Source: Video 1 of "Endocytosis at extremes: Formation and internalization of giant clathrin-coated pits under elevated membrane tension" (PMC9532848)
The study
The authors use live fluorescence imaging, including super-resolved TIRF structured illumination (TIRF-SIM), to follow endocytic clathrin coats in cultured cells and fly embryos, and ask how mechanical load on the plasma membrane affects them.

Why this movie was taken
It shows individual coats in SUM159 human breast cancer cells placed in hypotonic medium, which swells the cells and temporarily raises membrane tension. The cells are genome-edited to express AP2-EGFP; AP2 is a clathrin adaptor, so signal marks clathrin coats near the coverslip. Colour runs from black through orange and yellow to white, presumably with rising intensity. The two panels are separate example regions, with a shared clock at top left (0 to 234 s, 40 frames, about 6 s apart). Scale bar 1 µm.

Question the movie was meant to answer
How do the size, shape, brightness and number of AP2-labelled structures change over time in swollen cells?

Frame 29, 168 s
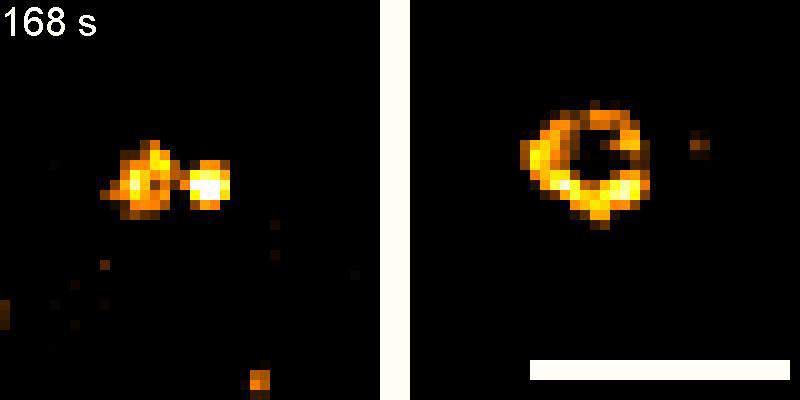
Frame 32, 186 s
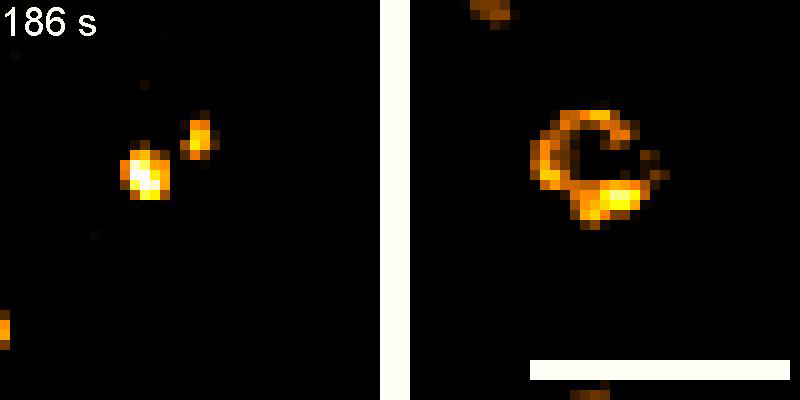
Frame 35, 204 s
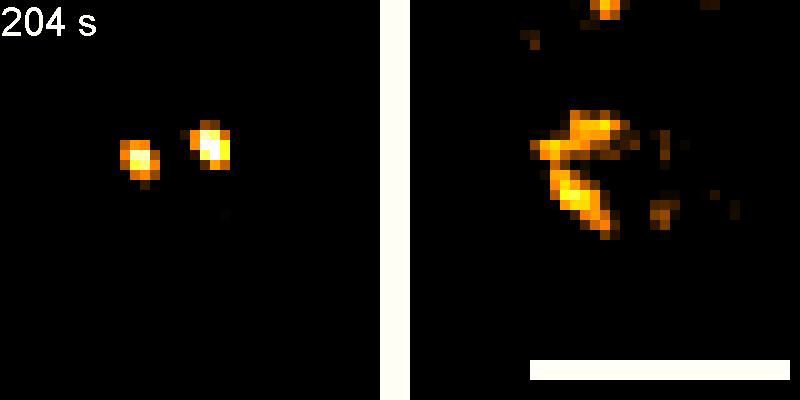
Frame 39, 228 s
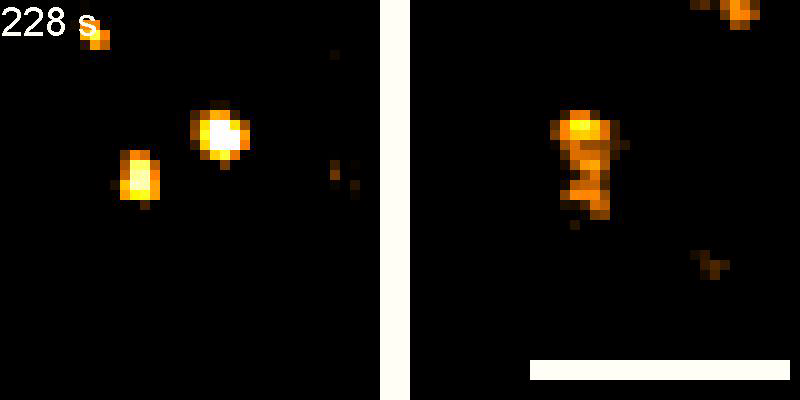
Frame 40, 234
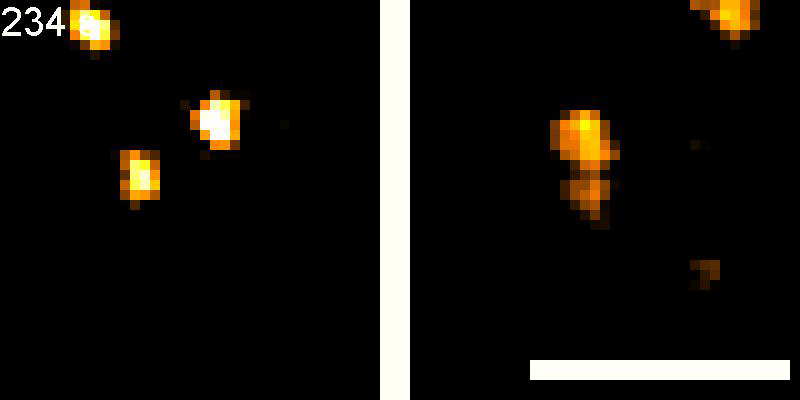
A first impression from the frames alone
As the open ring collapses, AP2 signal reappears across the centre that had been empty. Seen: the ring's centre was AP2-poor from about 78 s until the rim opened. Between 204 and 228 s the outer edge opposite the gap moves inward by roughly 0.1 µm. The surviving two-patch column then lies across the position of the old hole, not along the old rim. The end state is therefore not simply the ring minus one side. Inference: three processes could do this. A raised dome could sink back toward the coverslip and bring its AP2 into the evanescent field again. The remaining lattice could contract or slide inward. New AP2 could bind in the middle as the rim is lost. The first would mean reversible curvature of an oversized coat, which endocytic accounts rarely consider. Total AP2 falls overall, so refilling is modest.

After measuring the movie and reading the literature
Broken giant coat's remnant shifts over its hole
In one giant ring-shaped endocytic coat in a swollen human cell, the piece left after the ring breaks ends up, in image coordinates, about a tenth of a micrometre inward and over the old empty middle, but the movie cannot tell contraction of the piece from sliding or image drift.

The claim needs two tests that cannot be run: registration to a fixed landmark, and a height measurement. The panel holds no landmark and the label is AP2 alone. A third test was run and went against the claim.

In hypotonically swollen SUM159 cells, AP2 marks giant coats that appear as rings in TIRF-SIM. The right-hand coat opens at about 180-200 s, becomes a C, and ends as a dim column. The first reader noticed that the column lies where the hole had been.

Seen, in 1 of 1 coat that opens this way: the old hole read 15.1 ± 6.6 (maximum 27) in frames 19-34 and 47-63 in frames 37-40, four of four frames above the earlier maximum. The left edge ended about 0.1 µm further in, although only frames 39-40 pass its earlier range. The coat lost about 42% of its signal from 198 to 234 s.

Not established: that AP2 returned to the middle of the coat itself. Moving the late frames back by 77 nm restores old hole and rim values. A model allowing only a rigid shift and loss explains 0.73-0.78 of the last two frames, within the 0.60-0.93 of ordinary ring pairs. The steepest outer-left loss came before the refill, and in frames 36-38 the best arc shift is only half a pixel, so early filling looks like lobes thickening. The left panel could not be shown to share motion, so it does not exclude drift.

Inferred: the surviving piece was displaced inward, by contraction, straightening or sliding, as the rest was lost. The central gain is smaller than the neighbouring loss, so new AP2 is not required, though a brief rise at 210-222 s leaves it possible. A sinking dome should fill from the centre and hold its edge; lobes filled first and the edge ended inward. Height is untested.

It was not found elsewhere: in Video4 both measured fly coats (0 of 2) broke up without refilling while the rim remained, in another tissue with another label. The left coat here splits by bars across its hole.

Fig 3B, the only figure of this experiment, appears to show this coat to about clock 210 s, with arrowheads on separating segments, and the text reports splitting. Neither mentions the late shift. The nearest independent result is AFM cutting of clathrin lattices, which relax into smaller, more curved pits. What remains new is an undescribed late detail of one coat, so I score it low.

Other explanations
1. Image or cell drift plus loss (about 22%). For: 77 nm of shift cancels the refill; the loss-only rigid model is not excluded. Against, weakly: a clipped top-edge spot moves about +0.4 px (216-234 s); the left panel's lower-left spot stays at x 13.5-14.0 in frames 34-40, but shared motion between panels is not shown (dx r -0.22, permutation p 0.89).
2. Raised dome sinking back toward the coverslip (about 8%). For: brighter centre is the right sign; total rises 4401 to 5582 at 210-222 s. Against: lobes first, edge inward, total down 42% from 198 to 234 s. Needs height data, which cannot be obtained here.
3. New AP2 binding in the middle (about 8%). For: the same rise, and hole signal up while the arc shift is only 0.5 px. Against: total then falls to 3441. AP2 turnover cannot be seen in one colour.
4. Noise or reconstruction artefact (about 2%). Against: 4 of 4 final frames above the earlier maximum.

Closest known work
Nearest: PMC9532848 (opened, source): same coat and same break-up; leaves the 216-234 s shift undescribed.
PMC8363152 (opened): clathrin lattices cut by AFM tip on unroofed PTK2 membranes break into smaller pits of higher curvature, while the cut region is pulled down and flattened. Same: a broken large lattice reshapes. Differs: height measured, no live cell; the present movie has no height.
PMC8976038 (opened, keyword passages): axial STAR imaging; no curvature reversal in those passages. PMC5789089 (opened, keyword search): no match.
PMC4346611, PMC9576739: abstracts only, on tension and on actin at lattice edges.
Left as new: at most an undescribed late detail of one coat.

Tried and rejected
Landmark drift correction: impossible in this panel. Cross-panel jitter as a control: no correlation, so unusable. Rigid-arc fit as proof of shape change: not decisive. New loss-only rigid-shift test: came out against needing contraction, since end frames score 0.73-0.78 and control pairs 0.60-0.93; it is also weak, as no-shift scores 0.70-0.72 from frame 34. Saturation and repeated frames: not the cause. Fly Video4: top-ring hole 0-11 while the rim breaks, one later value of 34 at 180 s after the rim had gone; bottom-ring hole falls from 13-36 to 0-5 as its rim fades. Left coat: bars cross its hole before a small ring separates (by eye), not counted as a repeat.

